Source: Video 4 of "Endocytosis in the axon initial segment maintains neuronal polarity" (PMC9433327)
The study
The authors use living C. elegans, and cultured mouse, rat and human neurons, to ask how transmembrane proteins are kept in the axon or the dendrites. They focus on the axon initial segment (AIS), the zone between these two compartments.

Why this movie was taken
It is part of the basic description of endocytic machinery in the AIS. AP-2, an adaptor protein of clathrin-mediated endocytosis, is tagged with GFP at its own gene and switched on by flippase in chosen cells only (AP-2-FLPon-GFP). The neuron is most likely the PVD sensory neuron of an anaesthetised L4 larva with no endocytic mutation, but the caption does not say so. Three panels show the same field: AP-2 (green), a membrane marker outlining the neurite (magenta, probably myristoylated mCherry), and the merge. A printed clock runs from 0 to 72.32 s, with about 1.1 s between distinct frames (estimated from the clock). Scale bar 1 µm; pixels are large at this zoom.

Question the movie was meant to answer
How does the AP-2 signal in the AIS behave over time, in position and in brightness?

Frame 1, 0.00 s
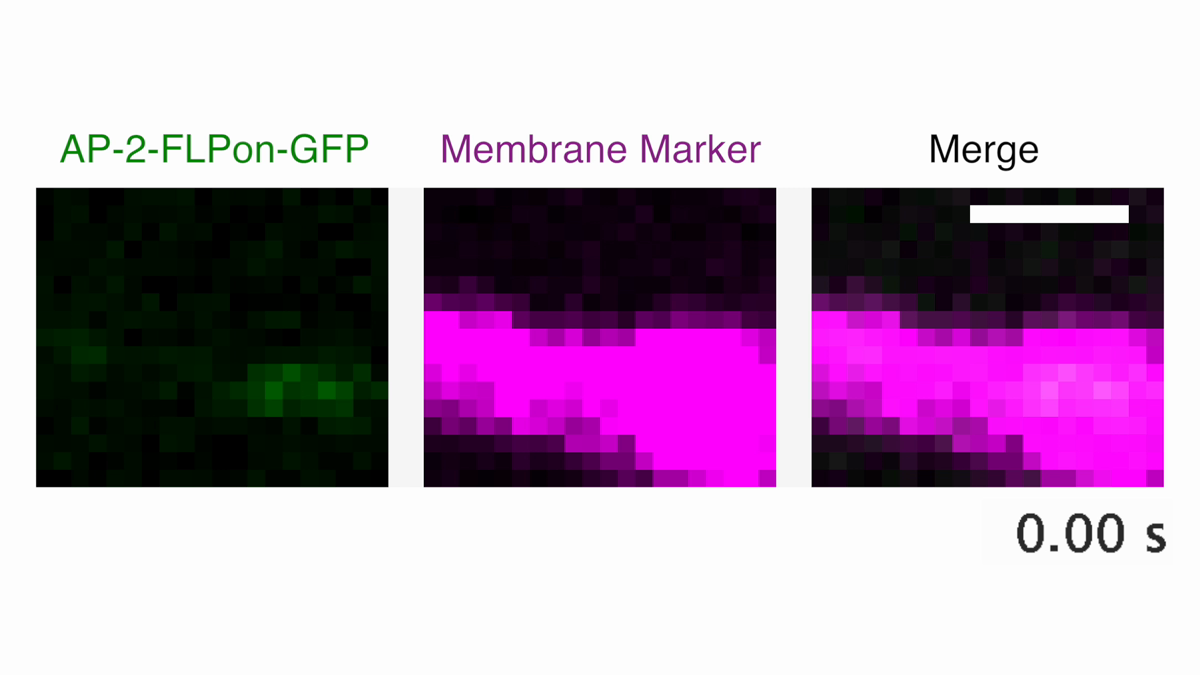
The axon initial segment of this neuron, probably PVD, is the stretch of membrane a protein must cross to pass between dendrite and axon, and here it carries a local concentration of AP-2. AP-2 works at the inner face of the plasma membrane: it binds PIP2 and sorting motifs in the tails of transmembrane proteins, and recruits clathrin. In other cells, coated pits gather AP-2, pinch off and lose their coat within roughly 20 to 100 s, although some clathrin structures persist much longer. Because the GFP sits on AP-2 expressed from its own gene, and only in flippase-expressing cells, the signal should report near-native levels without glow from neighbouring tissue.

At the start, AP-2 is uneven along about 2 µm of neurite. Most lies in a patch just under 1 µm long in the thicker part, with two slightly brighter peaks that may be adjacent endocytic sites close to the resolution limit. A much weaker spot lies in the thinner part. The membrane marker fills the whole width, so this view cannot separate surface AP-2 from an internal pool. One frame also cannot show whether the patch is an active pit or a stable assembly; its persistence, movement and brightness over the next 72 s will test that.

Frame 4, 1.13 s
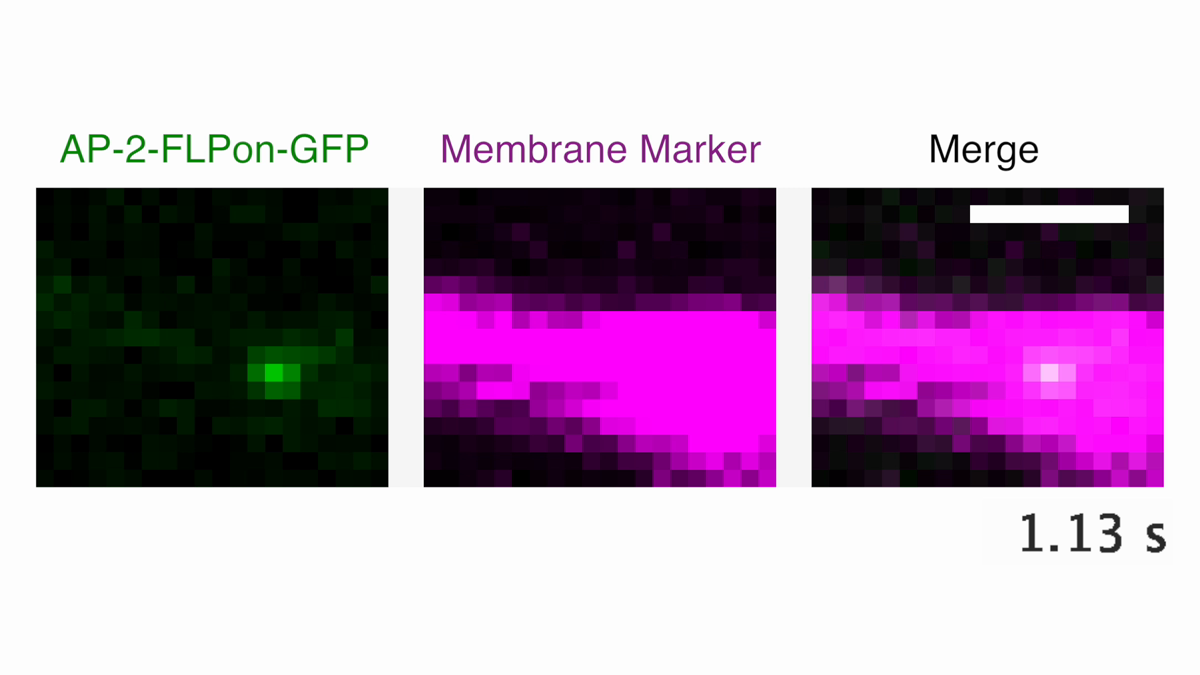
AP-2 in the thicker part of the initial segment is now gathering into one compact spot, where a moment ago it was an elongated patch. The spot is about 0.2–0.3 µm across, close to the resolution limit, which is the size expected of a single clathrin-coated structure or a tight group of them. It sits where the peak nearer the thin part was. It has shifted about 0.1 µm sideways, but the neurite's edge shifted with it, so AP-2 probably kept its place on the membrane.

The spot's peak is roughly two to three times brighter, and AP-2 signal summed over the whole thick part has risen by about 60%. The second peak has sunk into a weak shoulder, and the weak signal in the thin part is now spread out but not lost. This looks like the early build-up of an endocytic site, but in other cells a coated pit gathers AP-2 over many seconds, so 1.1 s is short for this much recruitment. A slight change in focus as the neurite moved, plus noise from few GFP molecules, is a likely contributor. The second peak is less secure as a separate endocytic site than it seemed at 0 s.

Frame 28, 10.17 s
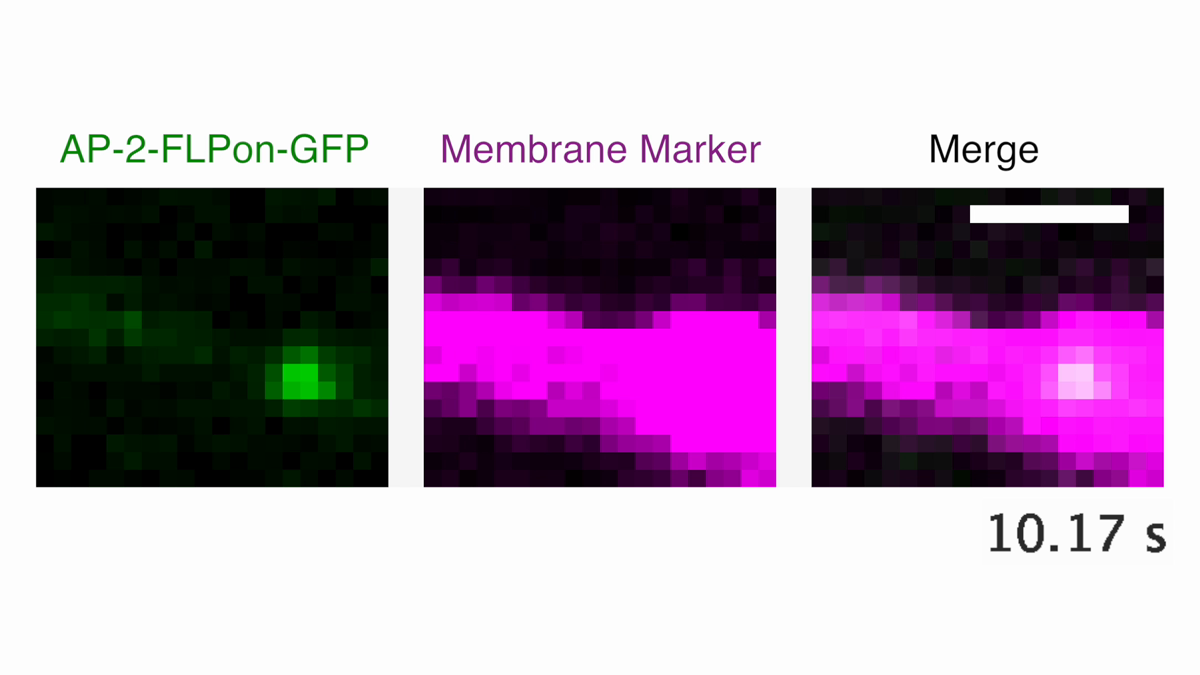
AP-2 builds up at one site in the initial segment over these 9 s and condenses there, so this looks like an endocytic assembly forming rather than a chance flicker of a few molecules. From 2 to 5 s the signal is still low and spread out, with a weak shoulder toward the thick neurite, much like the patch at 0 s. At 5.65 s it becomes one sharp, bright spot, dips at 6.78 s, then strengthens again to 10.17 s. Against the 0 s patch, AP-2 at the site has a little more than doubled and its peak is about three to four times higher, with large swings on the way.

That rise over about 10 s is the time scale on which coated pits recruit AP-2 in other cells. The abrupt swings, such as at 5.65 s, are too fast for recruitment alone, so small focus changes and noise probably contribute. Stronger AP-2 signal in the thin part at 10.17 s also suggests a focus contribution, though local exchange is possible.

The site has moved about 0.15–0.2 µm toward the thicker neurite, but the taper of the membrane outline shifts similarly, so AP-2 is probably anchored rather than travelling. A growing coated pit and the start of a longer-lived clathrin structure both fit.

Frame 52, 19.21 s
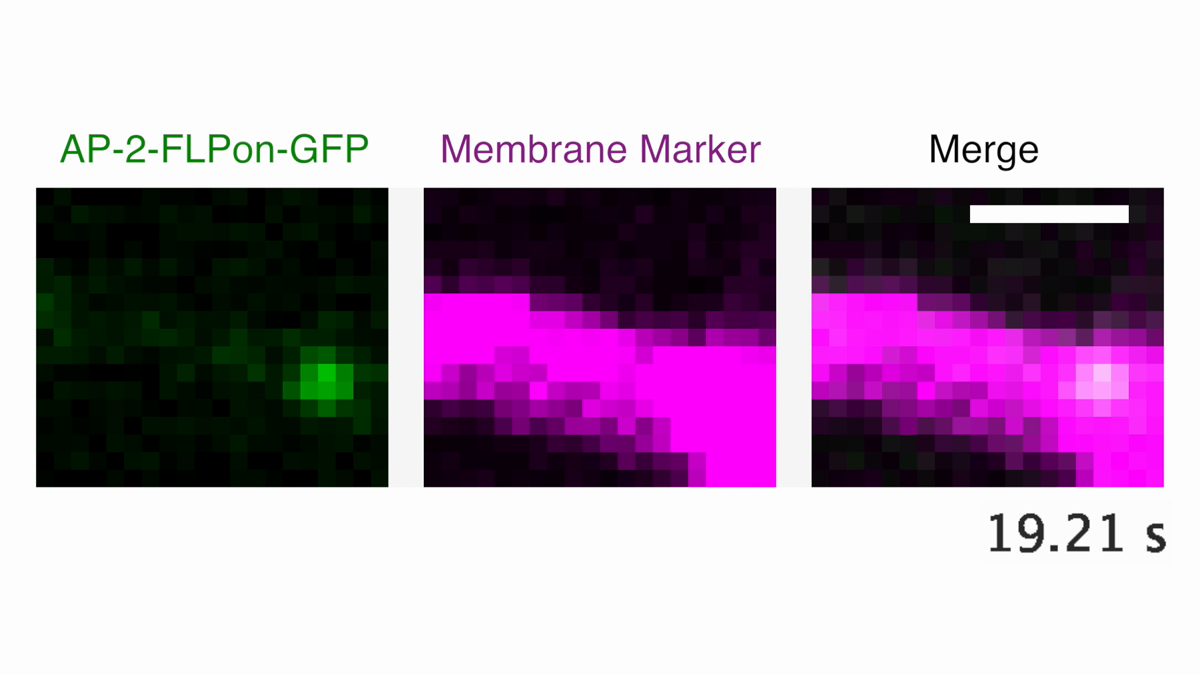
AP-2 reaches its highest level at this site and then partly falls back, still as a single assembly in the initial segment that is now at least 19 s old. That only reaches the short end of coated-pit lifetimes in other cells, so an ordinary pit and a longer-lived clathrin structure both remain possible. The spot stays near its peak from 12.4 to 15.8 s, nearly steady, as if recruitment has reached a plateau. It then loses about a quarter of its AP-2 signal at 16.95 s and regains much of it by 19.21 s. A dip that reverses within about 2 s is not disassembly; a small focus change or noise from few molecules is more likely. Weak AP-2 signal in the thin part does not rise and fall with the spot, so one uniform focus change does not explain both.

The site moves back and forth: about 0.2 µm toward the thick part by 13.56 s, partly back by 18.08 s, and out again, ending about 0.15 µm from where it was at 10.17 s. This roughly follows the changing outline of the thick end. By 19.21 s it lies nearer one edge of the neurite, probably because the neurite shifted or rolled, though a small slide along the membrane cannot be excluded. AP-2 shows no sustained travel along the neurite.

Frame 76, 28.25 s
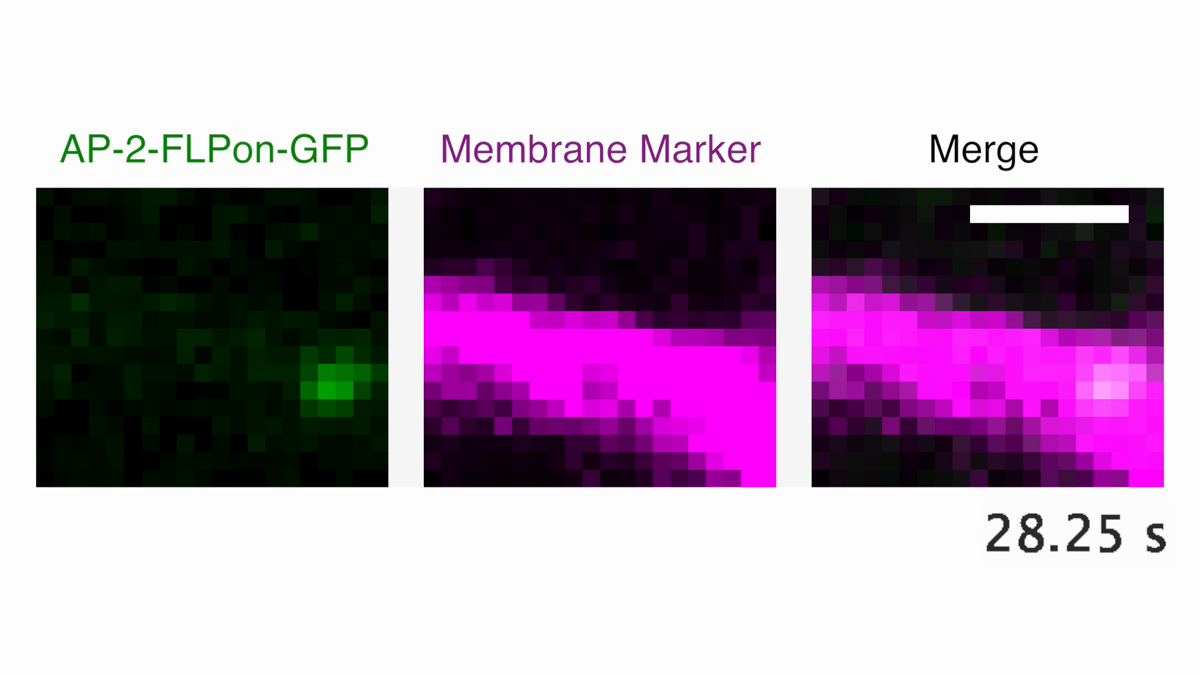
AP-2 keeps its single assembly in the initial segment, now at least 28 s old, but at a lower level than at its peak. The signal drops by about a quarter between 19.21 and 20.34 s and then holds roughly steady, about a third below the 12.4–15.8 s plateau. A step followed by a plateau does not look like disassembly: in other cells the coat is lost over about 6–10 s once uncoating starts (PMC2731173). Nor does it look like gradual bleaching. A small tilt out of focus or a partial loss of AP-2 could explain it. At 25.99 s the spot is lower and broader, but its total AP-2 signal is unchanged, so this is blurring rather than loss, and it is sharper again by 28.25 s.

Weak AP-2 signal in the thin part comes and goes, strongest at 25.99 s and nearly absent at 23.73 s. At 25.99 s it coincides with the blurred spot, which suggests tilting, but at 22.60 s it is also raised while the spot is compact, so tilting is not the whole story.

The site ends only about 0.1 µm further toward the thick part, within its own jitter, so AP-2 is probably still anchored. At this age an ordinary coated pit fits as well as a longer-lived clathrin structure.

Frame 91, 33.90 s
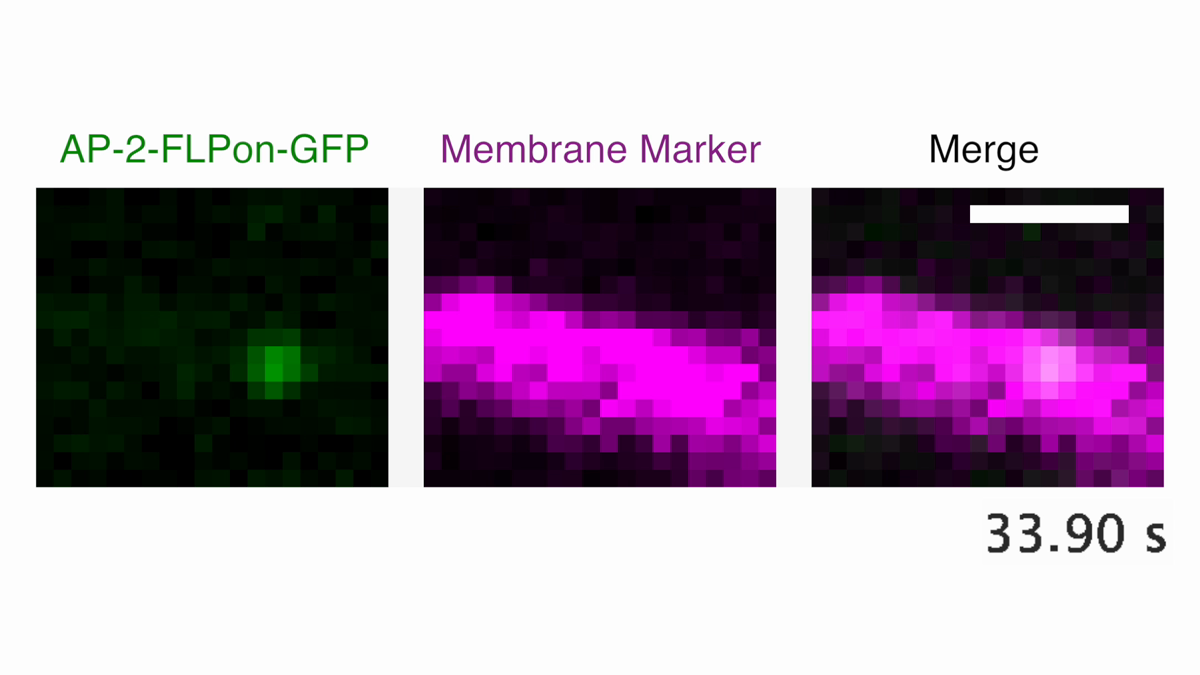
AP-2 stays gathered in one compact assembly, now at least about 34 s old, but this assembly has moved back toward the thin part of the initial segment. It barely moves until 31.64 s, then shifts about 0.35 µm in the next 2.3 s, undoing essentially all of its earlier drift toward the thick part. It is caught midway, still compact, at 32.77 s, so one structure moved rather than one site vanishing while another appeared. A back-and-forth path argues against steady transport along the neurite.

The cause is less clear than before. The thick end of the neurite dims and changes outline, so the neurite probably tilted or shifted, but its edges show no clear matching slide. The earlier view that AP-2 is anchored is therefore weaker: the assembly may have slid along the membrane, or it may be a freed vesicle that still carries AP-2.

AP-2 signal dips slightly at 31.64 s and recovers by 33.90 s, compact and about as bright as at 28.25 s. The movement therefore did not accompany disassembly, and an ordinary coated pit or a longer-lived clathrin structure still fits.

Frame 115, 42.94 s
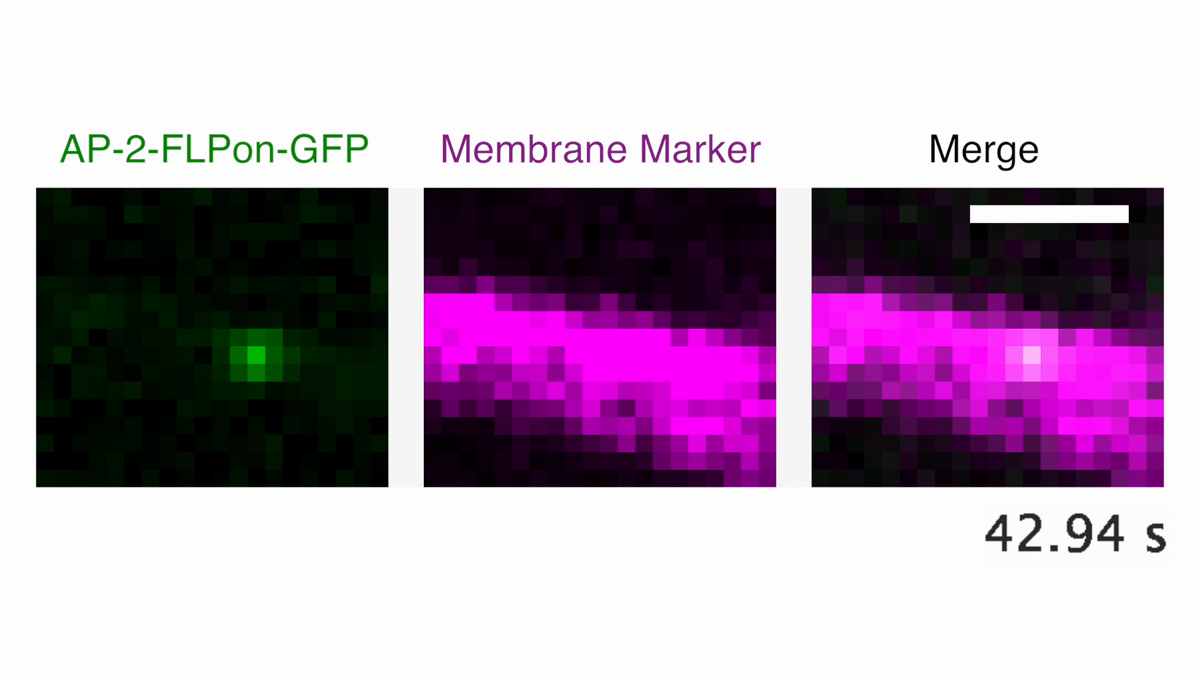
AP-2 keeps its single compact assembly in the initial segment, now at least about 43 s old and still not disassembling. Its brightness varies only modestly, slightly weaker at 40.68 s and tightly peaked again at 42.94 s, so there is no steady gain or loss of AP-2 over these 9 s.

The assembly wavers rather than travels: it steps about 0.15 µm toward the thin part between 36.16 and 38.42 s, drifts partly back by 40.68 s, then returns. It ends only about 0.1 µm from where it was at 33.90 s and slightly nearer one edge of the neurite. Such small reversals fit a membrane-held structure on a neurite that shifts or rolls slightly, although limited lateral sliding remains possible.

The freed-vesicle idea now looks weaker. In other cells uncoating takes about 6–10 s (PMC2731173), but here the signal persists undiminished about 9–11 s after the jump before 33.90 s. AP-2-marked pits in other cells last close to a minute on average (PMC2731173), so an ordinary coated pit still fits, as does a longer-lived clathrin structure.

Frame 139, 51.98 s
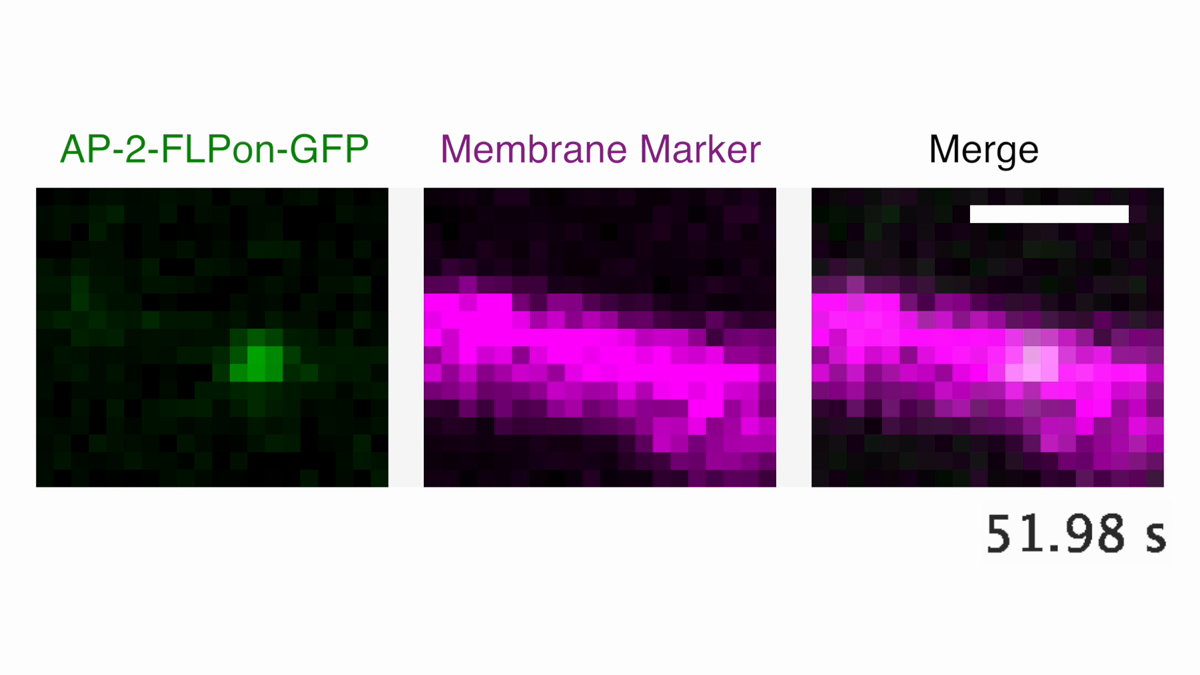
AP-2 remains in one assembly at the same place in the initial segment, now followed for about 52 s. This interval favours anchoring: the assembly stays within about 0.1 µm, with no further jump like the one before 33.90 s. A freely diffusing vesicle would probably have wandered further.

Its AP-2 signal is strong at 44.07–45.20 s, compact at 48.59 s, lower at 49.72 s, fully recovered by 50.85 s and still strong at 51.98 s. Disassembly should have continued after the dip, so defocus, noise from few molecules or limited AP-2 exchange are more likely. Weak AP-2 signal in the thin part, nearly absent near 46–47 s, is back by 49.72 s, and the bright neurite outline narrows, which could again reflect slight tilting.

In other cells, AP-2-marked pits last close to a minute on average, whereas flat clathrin plaques last several minutes (PMC2731173). An assembly of this age is therefore still within the ordinary range for a coated pit, and AP-2 alone cannot show whether the site is actively internalising membrane.

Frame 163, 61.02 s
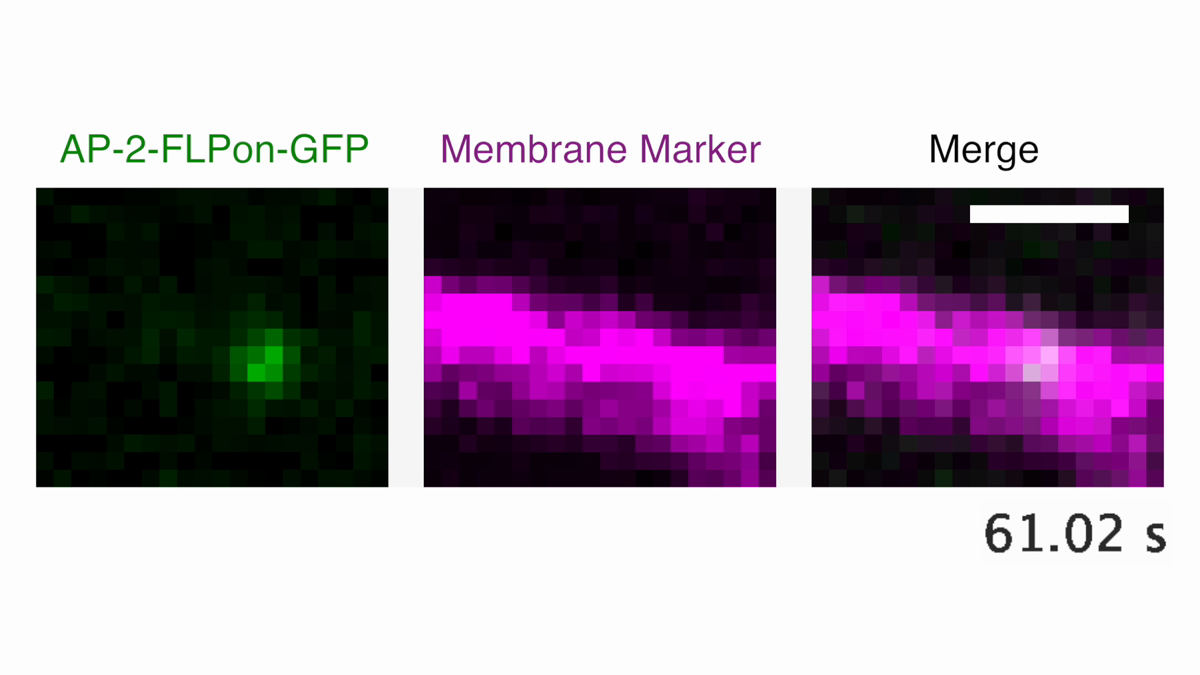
AP-2 holds the same single assembly in the initial segment, now followed for about 61 s, so the weakening near 50 s was not the start of disassembly. The assembly stays within about one pixel (0.1 µm) of its earlier place, which further supports attachment to the membrane rather than a drifting vesicle.

AP-2 signal is slightly weaker at 54.24 s and bright again from 55.37 s. By 61.02 s the spot is less sharply peaked and stretched across the neurite, but its total AP-2 is not lower: at 59.89–61.02 s it is the highest since about 19 s. AP-2 has crept up by roughly a fifth since 33.90 s, which fits slow continued recruitment and shows that bleaching is not draining the signal. A slow change in focus could produce a rise this small. The membrane outline also changes, its bright band narrowing along one edge by 61.02 s, while the weak AP-2 signal in the thin part fades.

The assembly has now reached about the average lifetime of AP-2-marked pits in other cells (PMC2731173), so it is not unusually old. An ordinary pit, a longer-lived clathrin structure, or successive pits forming at one unresolved hotspot would look similar.

